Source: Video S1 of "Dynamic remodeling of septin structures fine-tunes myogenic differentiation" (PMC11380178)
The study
The authors ask what septins, a family of filament-forming cytoskeletal proteins, and Septin9 in particular, do while mouse muscle precursor cells (myoblasts) differentiate into fusion-competent myocytes and then multinucleated myotubes. They use C2C12 cells and primary mouse myoblasts.

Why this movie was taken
To follow Septin9 in living cells during the early steps of differentiation. The cells are C2C12 myoblasts with meGFP inserted by CRISPR/Cas9 at the C-terminus of endogenous Septin9; no knockdown is mentioned for this movie. They are in low-serum differentiation medium at 37°C. Single panel, greyscale: brightness is Septin9-GFP, imaged by TIRF (488 nm laser, 60x oil objective), so only signal close to the plasma membrane facing the glass is seen. Actin and nuclei are not labelled. One frame every 30 min; the printed clock (hours:minutes) runs from 00:00 to 18:30. The figure legend says acquisition began 12 h after differentiation onset, whereas the methods say after medium change, so the clock's zero is uncertain. Scale bar 5 µm.

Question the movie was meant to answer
What do Septin9 structures near the membrane look like as myoblasts begin to differentiate, and does their shape, arrangement or movement change over time?

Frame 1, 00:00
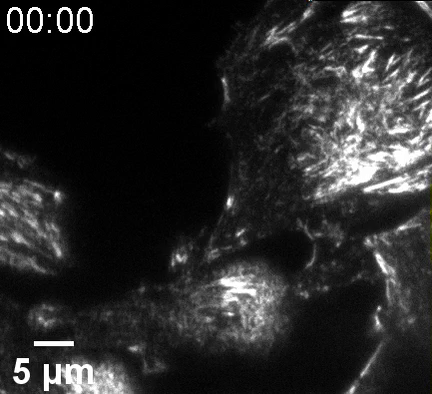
These are myoblasts, muscle precursors pushed by serum withdrawal to leave the cell cycle, elongate, align and eventually fuse. Septin9 is a subunit of septin hetero-oligomers, rods that join end to end into filaments, and in other cells these filaments bind anionic lipids, bundle along actin stress fibres and stiffen the cortex. Because meGFP sits on the endogenous protein, the signal reports native Septin9 at the adherent membrane. The experiment asks whether this scaffold is kept or rebuilt as the cells change shape.

At the start, Septin9 is already highly polymerised. The large, spread cell carries a dense central meshwork of short filaments, which gives way to straighter, roughly parallel bundles toward one side and along its lower border; these probably follow stress fibres, though actin is unlabelled. The cell at the opposite side holds similar parallel bundles. The thin lamella has only faint, sparse Septin9, with short bright segments along its concave free edges, where septins could support curved or tensed membrane. A neighbouring cell shows a few thick bars within a diffuse haze, so its filaments may be less organised or its membrane less closely apposed to the glass. The large cell's lamella already abuts this neighbour around a small gap, but each cell keeps its own array and no fusion is evident.

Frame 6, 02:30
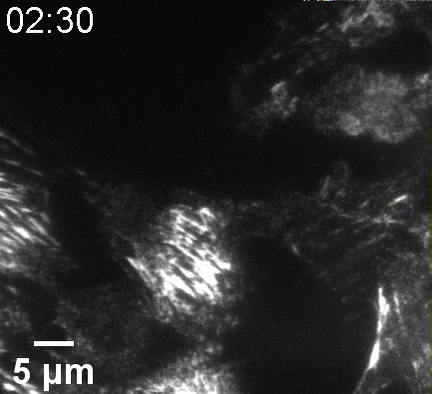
The Septin9 scaffold is remodelled cell by cell, with assembly in one myoblast and loss in another. In the central neighbour, the few bars become a compact array of parallel bundles, so the haze noted earlier was a passing state. The bundles start nearly along the cell and turn gradually, by about 25° at 01:30 and 35° at 02:30, while the array grows. Septin9 probably follows stress fibres as they realign, by reassembly or by rotation of the cell cortex.

The large cell first shifts from a tangled meshwork toward more parallel bundles, its lamella still abutting the central cell. Then, between 02:00 and 02:30, its filaments vanish, its lamella withdraws from that contact and only a reduced, hazy patch remains. The adjacent cells keep crisp bundles, which argues against general focus loss. The cell has probably retracted or partly rounded up, lifting its membrane from the glass, perhaps with septin disassembly; TIRF cannot separate these. Mitotic rounding is possible in a cell that has not left the cycle, but no division is visible.

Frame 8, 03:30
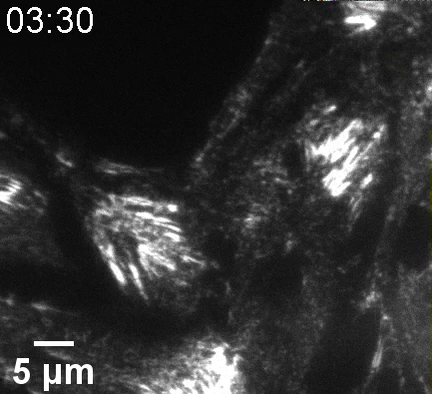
A Septin9 scaffold is rebuilt within an hour where the large myoblast retracted. By 03:00 a faint lamella again reaches the central neighbour behind a taut free edge, and short, tangled filaments appear beneath the cell body. By 03:30 these have become thick, parallel bundles, while the lamella stays septin-poor. Filaments probably reassemble on stress fibres as adhesion and tension return, although re-contact of membrane with preserved filaments could contribute.

The rebuilt array covers less than a third of the original one's visible area, about 80 against 260 µm², and a second compact array appears at the edge of the field beside it. Rounding, respreading and two smaller arrays would all fit a mitosis. However, the division itself was not caught, and the second array may belong to an unrelated neighbour.

The central myoblast's array also changes: it becomes irregular at 03:00, then resolves into a fan of bundles and shifts away from the respreading cell. Its cortex is probably being reoriented by migration or by changed traction as the neighbour returns. Septin9 along the concave edge of another cell weakens. The two cells touch again, but this signal cannot show membrane fusion.

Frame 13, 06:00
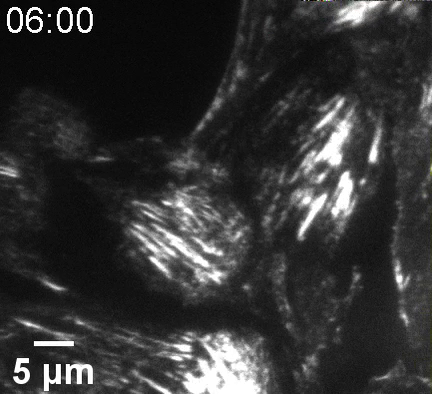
Septin9 filaments in neighbouring myoblasts are becoming longer and more parallel, but each cell keeps its own axis. In the respread cell, the compact bundles first loosen into an irregular, partly curved array at 04:00. By 05:00 they have become long, parallel bundles, and by 06:00 fewer, thicker, more widely spaced ones. Septins are probably reassembling and coalescing along stress fibres as the cell regains tension. Its lamella also advances into the free space, and Septin9 now lines the concave edge, perhaps supporting curved or tensed membrane.

The central myoblast's fan closes into an oblique parallel array by 04:30–05:00. From about 04:30 it also reverses its earlier drift and moves roughly 5 µm toward the respread cell by 05:30, with a finer meshwork on the side facing it, perhaps newer assembly under advancing cortex. The lower cell also gains long, thin bundles beside its dense patch. The two neighbouring arrays remain distinct and differently oriented, so their cortices show no sign of merging, although this does not exclude membrane fusion.

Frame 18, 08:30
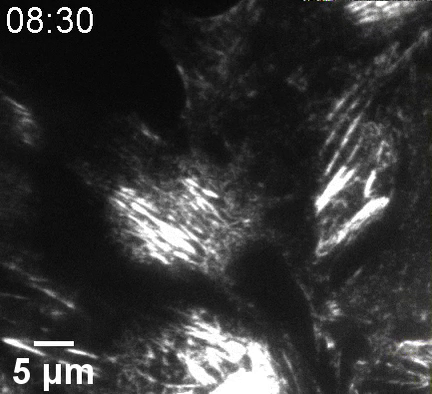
Septin9 order now diverges between cells: the central myoblast keeps a parallel array, while the lower cell and part of the respread cell turn to curved or angular assemblies. The ordering noted at 06:00 was therefore not a one-way trend shared by all. In the respread myoblast, crowded parallel bundles gain angled, curved elements at one end from 07:00. By 08:30 a few thick bars frame an interior of fine filaments, and the array has moved away from the central cell. Filaments probably coalesce along heavily loaded stress fibres at the array's margin while others disassemble between them.

The lower cell loses its long side bundles around 07:00, forms curved and angular thick bars by 08:00, then oblique bundles again by 08:30. The central cell's bundles stay strongly aligned on one axis throughout, but they crowd together, and a fine mesh spreads toward its neighbour at 08:30, perhaps new assembly beneath advancing cortex.

The respread cell's lamella, or one overlapping it, advances about 4 µm further into free space, mostly by 08:00, and now carries short, sparse filaments. The neighbouring arrays stay distinct.

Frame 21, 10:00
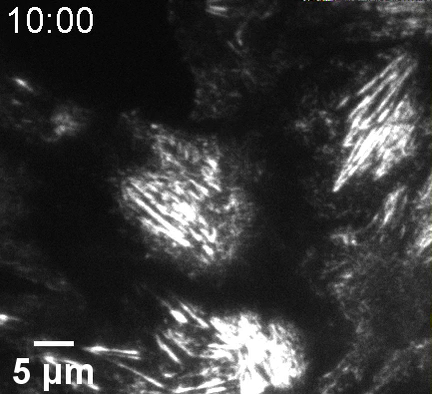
Each myoblast keeps rebuilding its Septin9 scaffold within about an hour, so even thick bars are temporary. In the respread cell, the framing bars shrink and break into thinner, partly crossing filaments by 09:00. These resolve into parallel bundles by 09:30 and a compact, closely packed array by 10:00, shifted further from the central cell. Septins are probably released and reassembled as stress fibres reorganise in a moving, contractile cell.

The central cell holds its axis. Its bundles thicken and spread sideways at 09:00, then thin and separate, with mesh at their margin. The mesh toward the respread cell dims while a faint one extends toward the lower cell, then withdraws by 10:00. The earlier "advancing cortex" reading now looks too directional: this is more like probing protrusion and retraction.

The lower cell's oblique bundles become a dense mass of splayed short filaments by 10:00, perhaps under converging tension. The septin-poor lamella stops advancing and loses its Septin9-lined edge. The arrays remain separate.

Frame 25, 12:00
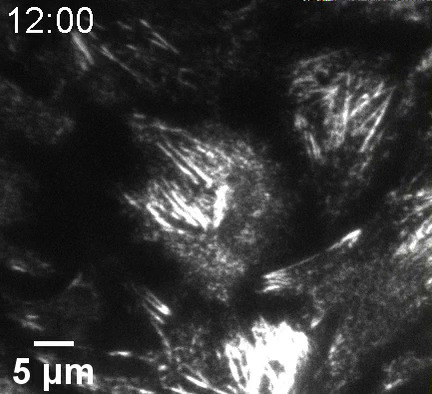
The myoblasts are closing the gaps between them, sending out septin-poor margins or Septin9-anchored protrusions while the scaffolds behind keep reorganising. The central cell keeps its oblique bundles, but from 10:30 they converge on a steeply angled thick bar, a V still present at 12:00. It probably marks where differently oriented stress fibres meet under load, and it shows that some thick assemblies outlast the one-hour turnover I suggested. Beyond it, fine mesh spreads toward both neighbours by 12:00, consistent with protruding cortex before bundles form.

The cell beside the lower myoblast extends a pointed protrusion at 11:30. By 12:00 short parallel bundles fill its tip and Septin9 lines a taut concave edge, as expected if adhesions anchor a tensed arc.

The respread cell's array loosens, thickens at 11:30, then becomes a tangled fan. The lower cell's mass splays at 11:00 and recompacts. A cell with sparse, thin filaments also moves into the former free space. The arrays stay separate.

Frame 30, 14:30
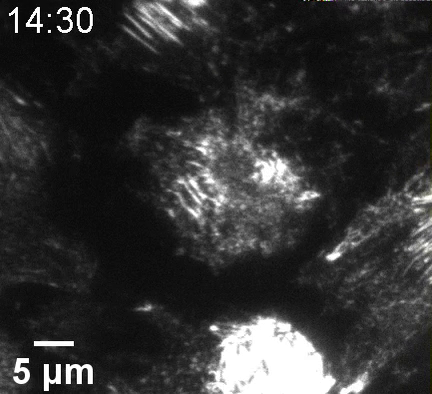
The myoblasts are repositioning, and their Septin9 arrays reorganise as they go. The respread cell's array appears to glide past the central cell, folding into an angled bar at 12:30 and a zigzag at 13:00, then straightening into parallel bundles by 14:00 as it leaves the field. Septins probably reassemble on stress fibres as traction changes direction.

The central cell's V is gone by 13:00, so that thick assembly was longer-lived but still temporary. Its bundles shorten and lose their common axis, while a small Septin9 focus on the opposite side, present from 12:30, gives way to widespread short filaments at 14:00 and a dense tangled cluster by 14:30. A slender, mesh-containing extension starts toward the lower cell at 12:30, reaches its margin at 13:00 and is gone by 13:30, a brief probing contact. Fine mesh later extends into the vacated space, probably beneath protruding cortex.

The lower cell's splayed mass rounds up into a bright patch by 13:30 and its side bundles fade. The saturated core grows from about 40 to 90 µm² by 14:30, so contraction alone is unlikely; Septin9 may be accumulating or the membrane lying closer to the glass. Its neighbour's pointed protrusion draws back stepwise by about 10 µm, keeping Septin9 at its tip. Dark gaps again separate most cells.

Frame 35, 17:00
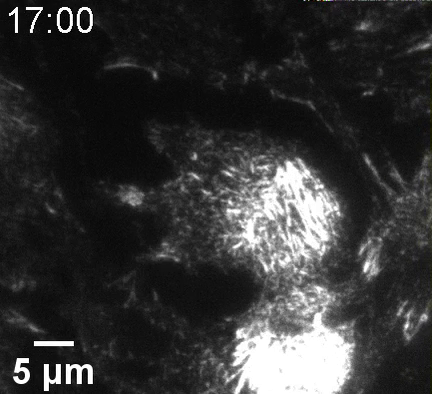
The central myoblast turns toward the lower cell and makes broad contact with it, rebuilding its Septin9 scaffold as it goes. A second slender, septin-containing extension touches the lower cell's margin at 15:00 but has drawn back to a stub by 15:30, like the brief probe at 13:00. By 16:30 a wider one filled with fine mesh arrives, and it is still there, broader, at 17:00. It outlasts either earlier probe, perhaps because adhesions have formed. At 17:00 the mesh is continuous with the lower cell's margin, so that cell may contribute to it.

Behind it, the tangled cluster spreads into mesh, filaments gather along the margin by 16:00, and by 17:00 dense, roughly parallel bundles point toward the contact. The opposite side thins into tapered, septin-poor remnants, as in a retracting rear. Septins probably coalesce on stress fibres aligned with the new traction axis.

The side neighbour's pointed protrusion withdraws, reappears with a Septin9-rich tip at 16:00, then retracts again. The gap between the central and lower cells is now bridged, but their dense arrays remain distinct; the signal cannot distinguish adhesion or overlap from fusion.

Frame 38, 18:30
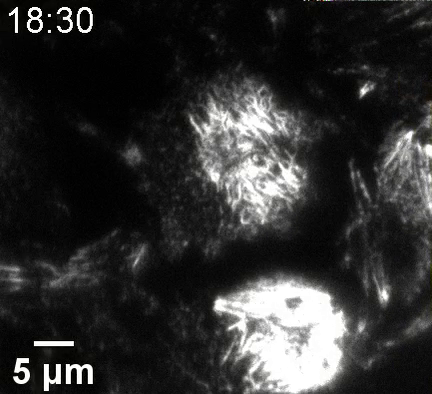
The central myoblast has let go of the lower cell, so the broad contact was a longer probe rather than a lasting union. The mesh-filled bridge is gone by 17:30 and a dark gap persists to the end, which argues that these two cells had not fused.

As the bridge goes, the central cell's dense bundles give way to mesh with a few marginal filaments. By 18:00 they have re-formed as a thick oblique array, and by 18:30 this is a compact, interwoven network with curved filaments and small loops. A ring about 1 µm across also lies in its sparse side region at 17:30 and 18:00. In rat kidney cells, septins not bound to actin form O- and C-shaped rings, both after actin depolymerisation and in migrating cells [PMC535351]. Local stress-fibre slackening is therefore possible here, but so is ordinary motility.

The lower cell, still saturated, faces the gap with a flat edge at 17:30 that is smooth and convex by 18:30. The gap stays roughly 5–7 µm wide, so the two cells do not close on each other again. One side neighbour builds a fan of bundles, and another extends a bundle-filled protrusion. Septin9 ends the movie still filamentous and rapidly remodelled, without settling into a single architecture.

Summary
Septin9 joins other septins in filaments beneath the plasma membrane. In other cells these bundle along actin stress fibres and stiffen the cortex. Here the adherent cortex holds polymerised Septin9 throughout, mostly under the cell bodies, while lamellae stay septin-poor apart from mesh and segments along taut edges.

At 00:00 one large myoblast carries meshwork and bundles. It loses this scaffold as it retracts by 02:30, and a much smaller array of thick parallel bundles stands there by 03:30. Bundles lengthen and align by 06:00. The lower cell and part of the respread cell then turn curved or angular by 07:00–08:30, while the central cell keeps an aligned oblique array until about 12:00, with a V-shaped junction from 10:30. From 13:00 it loses that alignment, passing through dispersed mesh and a cluster at 14:30. It touches the lower cell briefly at 13:00 and 15:00, bridges to it broadly at 16:30–17:00, lets go by 17:30, and ends with a compact, interwoven network. The lower cell's Septin9 becomes a growing saturated mass. Most remodelling probably follows changing traction and adhesion. No fusion is demonstrated.

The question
The movie answers this partly. Septin9 forms short filaments, parallel bundles, fine mesh and edge-lining segments, and their shape, arrangement and position clearly change within 30–60 min (00:00, 03:30, 10:00). Cells can differ at the same moment, and arrays move and reorient with their cells.

A lasting change with differentiation is less clear. In the central cell, filament alignment (0 for none, 1 for perfectly parallel) is about 0.4–0.7 from 03:30 to 12:30 and about 0.1–0.3 from 13:00 to the end, apart from a local bundle patch at 17:00. The network at 18:30 also has curved filaments and small loops. Neighbours still build straight bundles, however. Few cells, no growth-medium control, no differentiation marker and 30-min gaps, which make cell tracking uncertain, prevent attributing this shift to differentiation.

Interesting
1. Rings and loops (17:30–18:30). A ring about 1 µm across and small loops in the network suggest septins curling where actin support falls; similar rings occur in moving cells elsewhere [PMC535351]. I am fairly sure of the shapes, but unsure of the cause. Image actin and Septin9 together at super-resolution, and test whether mild actin disruption produces similar rings.

2. Scaffold loss and return (02:30–03:30). A whole array disappears, and within an hour an array with under a third of its area stands there, with a second compact array nearby. This could be mitosis yielding two daughters, or contraction and membrane lift-off in one cell. The loss near the glass is clear; division and disassembly are not. Alternate TIRF with confocal imaging every minute, with membrane and chromatin markers.

3. Septin9 build-up in the lower cell (10:00–18:30). Splayed filaments round up into a saturated mass by 13:30, and the saturated area grows from about 40 to over 100 µm² by 17:30. Contraction alone would shrink it, so increased Septin9 or closer membrane contact is more likely. I am confident of the growth, but not of its cause, and a link to differentiation is a guess. Measure unsaturated whole-cell Septin9 with a myogenin reporter and a membrane marker, and inhibit myosin II.

